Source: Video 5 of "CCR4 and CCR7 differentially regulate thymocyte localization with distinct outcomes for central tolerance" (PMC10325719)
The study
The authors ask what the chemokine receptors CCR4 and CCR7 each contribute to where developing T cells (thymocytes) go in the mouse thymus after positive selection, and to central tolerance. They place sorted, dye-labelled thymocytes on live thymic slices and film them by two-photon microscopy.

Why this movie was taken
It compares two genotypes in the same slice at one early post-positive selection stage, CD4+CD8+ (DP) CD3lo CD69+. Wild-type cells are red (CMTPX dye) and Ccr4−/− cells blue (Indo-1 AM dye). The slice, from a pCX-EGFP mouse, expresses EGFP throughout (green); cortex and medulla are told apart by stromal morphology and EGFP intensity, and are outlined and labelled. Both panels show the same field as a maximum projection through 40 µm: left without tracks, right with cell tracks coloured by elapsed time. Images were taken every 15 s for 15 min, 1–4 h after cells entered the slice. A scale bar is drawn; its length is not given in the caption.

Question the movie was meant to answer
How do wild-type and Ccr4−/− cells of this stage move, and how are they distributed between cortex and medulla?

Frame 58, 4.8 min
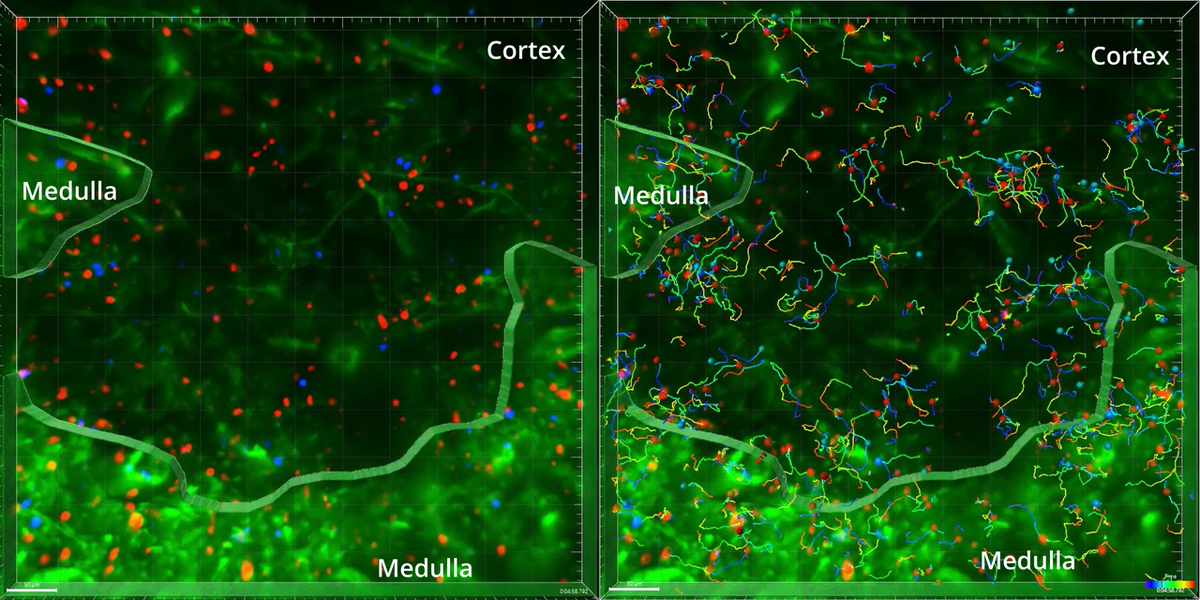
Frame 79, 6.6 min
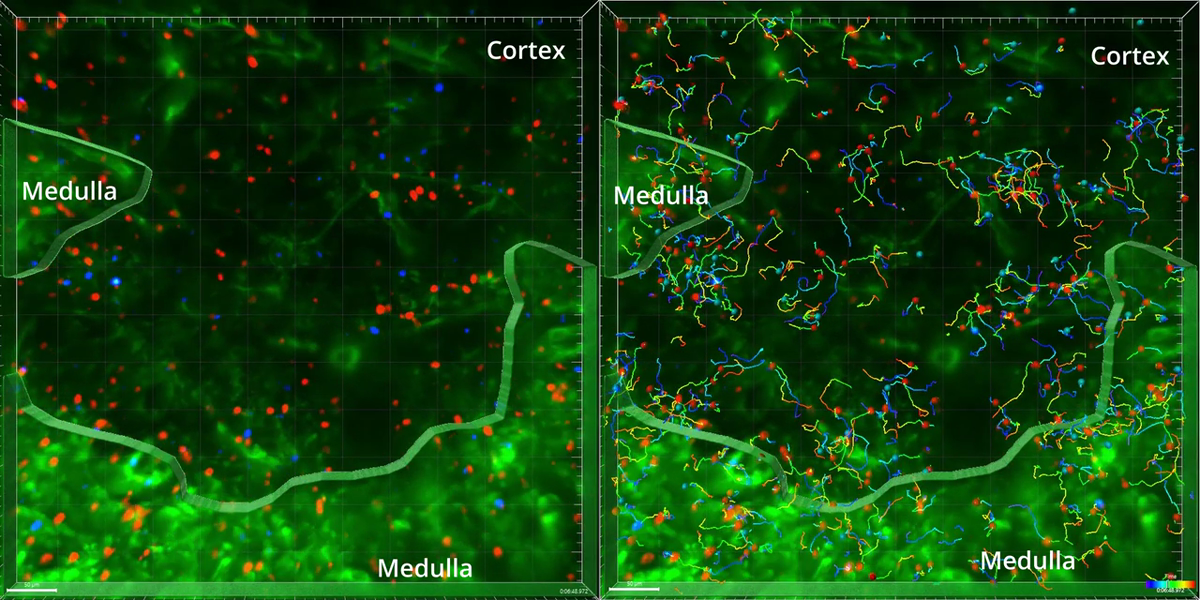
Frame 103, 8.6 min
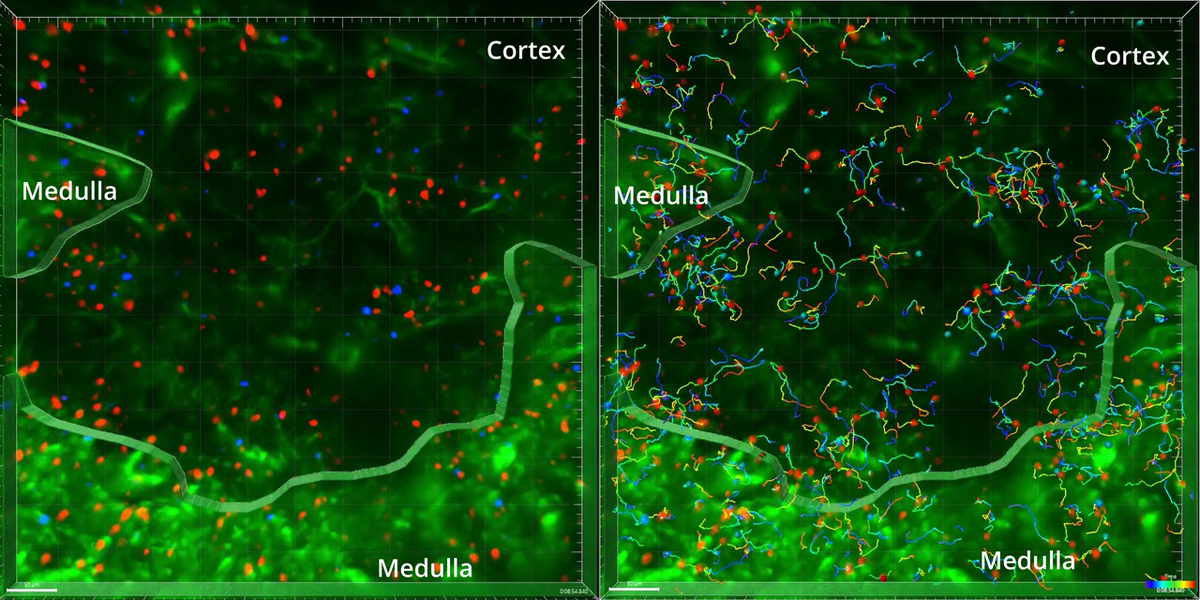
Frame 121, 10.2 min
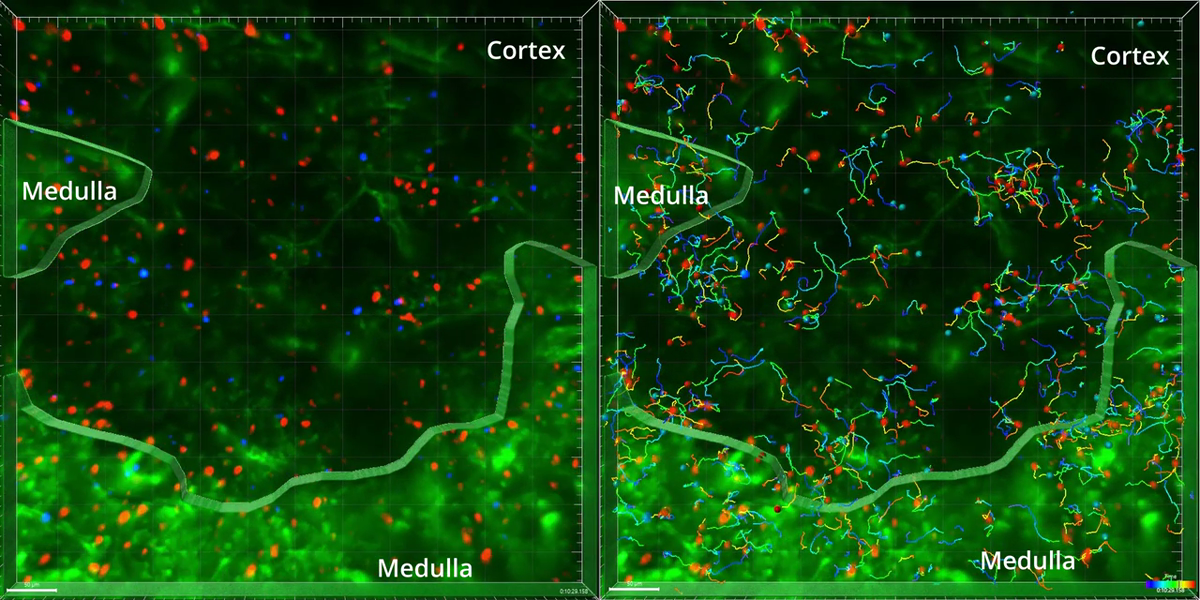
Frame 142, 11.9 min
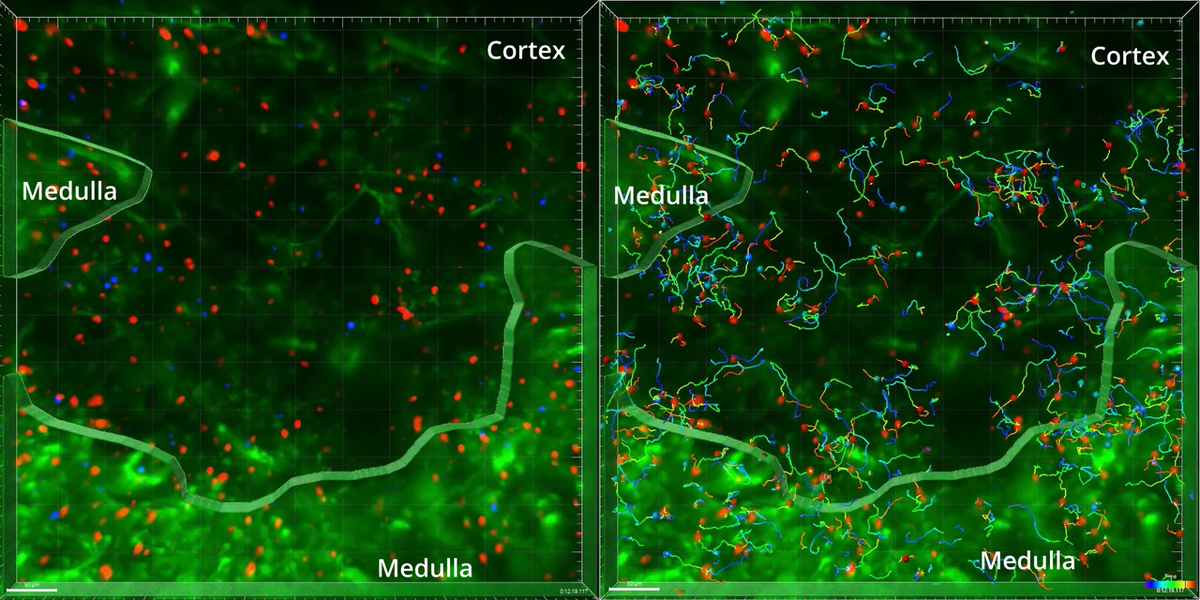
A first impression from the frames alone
A Ccr4−/− cell flares in Indo-1 while almost stationary, then moves off. Seen: one mutant's signal becomes very bright with a whitish core at about 6.4–6.8 min. Its position hardly changes from then to about 7.7 min. It then dims toward its neighbours' level and creeps steadily away to about 11.5 min. Known: Indo-1 is a calcium dye, and in thymocytes calcium rises accompany TCR-driven slowing. Inference: this may be a stop-and-signal episode by a cell lacking CCR4, followed by release. The background uses Indo-1 only as a genotype label, so its calcium information may lie unused in this recording. No ratio is shown, so a change of depth or rounding could also brighten the cell.

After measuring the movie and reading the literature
A brief dye flare, not a calcium rise
One dye-labelled immature T cell flashes brighter for about 30 seconds as it slows, but the channel used records the dye's low-calcium light, so a calcium rise should have dimmed it; what caused this single flash cannot be tested in the movie.

Thymocytes that meet a strong T-cell-receptor signal raise calcium and slow down, as ratiometric Indo-1 imaging in thymic slices has shown. The question is whether one Ccr4-/- cell here shows such a stop-and-signal episode. The deciding tests, an emission ratio and a z position, cannot be run on this movie.

The flare is real, in one cell, 1 of 19 long blue tracks. A blue cell below the small medullary lobe turns cyan-white at 6.25-6.5 min, its green excess rising from 29 to 140 within 30 s and falling to about 40. It is the strongest of 768 blue detections in darker stroma, and the frame background does not jump. The slowing is real but brief: the cell still moves as the flare begins, is slowest at 7.0-7.5 min when most of the flare has gone, and leaves from about 7.75 min. It slows and brightens again, less, at 10-11 min.

The calcium-rise reading fails on what was recorded. Methods list one Indo-1 band, 473/24, named 'low calcium'. The laboratory's earlier calcium study used such a band as the denominator beside a 400/50 high-calcium band. A calcium rise should dim this cell, and no second band is listed.

What made the flash is not settled. It is a compact spot, green with some red, centred on the cell and moving with it. Plain overlap with green host tissue fits poorly: 223 other green-bright blue detections have median red 16, against 76-91 in this core. In videos 6 and 8, and weakly in 7, blue-saturated pixels gain red as they gain green, so I favour a strongly dyed core seen through sparse 5 µm depth sampling and a clipped display.

Three measurements speak against that. Fitted blue and blue area barely rise while green rises about six-fold, so the whole cell did not simply brighten. Other cells in this movie do not show the red gain. And within this cell green is weakly higher when it is slow (rho -0.40, p=0.03), though it was selected for that.

Across cells, brightness does not mark stopping here (rho 0.005). Strong transients fell at below-median speed in 1 of 4 tracks here and in 1 of 5, 0 of 3 and 2 of 3 elsewhere; movie 6's weak pooled correlation is not seen within tracks.

The paper neither reports nor plots the event. With no Indo-1-labelled wild-type cells, nothing can be said about CCR4.

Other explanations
1. Calcium rise with TCR-driven stop, the reader's idea (about 3%). For: brightening overlaps slowing in this one cell, twice. Against: wrong sign for 473/24; flare starts before the slowest steps and is mostly gone by them; no general link with speed.

2. Calcium fall (about 5%). For: right sign for the band. Against: fitted blue hardly rises; the cell moved fast beforehand, opposite to the known high-calcium/slow state.

3. EGFP-bright host process or small cell overlapping, or green material carried by the cell (about 15%). For: the jump is almost wholly green and compact, and blue hardly changes. Against: the core also turns red, unlike EGFP pixels (median R 8-18) or other green-bright blue cells; the spot stays centred on the moving cell; green at the fixed point is mostly 40-51 before arrival (58 as it arrives) and 41-57 after departure.

4. Broadband autofluorescent or debris material in or beside the cell (about 10%). For: green plus red without blue, and a small, nearly immobile red dot lies 4-5 px away. Against: a red trough separates dot and core; the second brightening is about 30 µm away.

5. Two overlapping blue cells (about 2%). Against: both visible neighbours stay separate.

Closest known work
PMC6525199 (opened), nearest: Indo-1 thymocytes on slices, similar microscope, but with 400/50 (high calcium) and 480/40 or 473/24 (low calcium) bands and a per-cell ratio. Activated cells slow, and rare high-calcium slow cells occur on wild-type slices. Differs: ratiometric, single-positive cells, no CCR4 loss.

PMC3660248 (opened by passages): Indo-1 LR ratio in CD4+CD8+ F5 thymocytes on slices; rapid calcium rise and migratory arrest after peptide, inverse relation of calcium and motility. Differs: peptide-driven, ratiometric.

PMC6277225 (abstract only): ERK activity inversely related to motility in DP thymocytes.

PMC10325719 is the source. My searches found no calcium-episode study in Ccr4-/- thymocytes. What is left as new is only one unexplained bright flash in one cell.

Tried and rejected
First survey missed the target because its background cut was too strict; redone so that the target is recovered as the top event. Frame-wide intensity step: rejected. Uniform whole-cell brightening: weakened, because fitted blue hardly rises. Core red as spill from the adjacent red dot: rejected by the trough between them. Plain EGFP overlap: weakened by core red. Brightness-speed link: absent in the main movie, 7 and 8; movie 6 has a weak pooled correlation (rho -0.18, p about 1e-23) that goes with slowing but is not seen within tracks (r -0.045, p=0.22) and is confounded by blob size. Red CMTPX cells fluctuate at least as much in clipped integrated intensity (peak/median 90th percentile 1.67 red, 1.52 blue), though clipping limits this test and it does not reproduce a six-fold green jump. Linking is nearest-neighbour on a 2D projection.

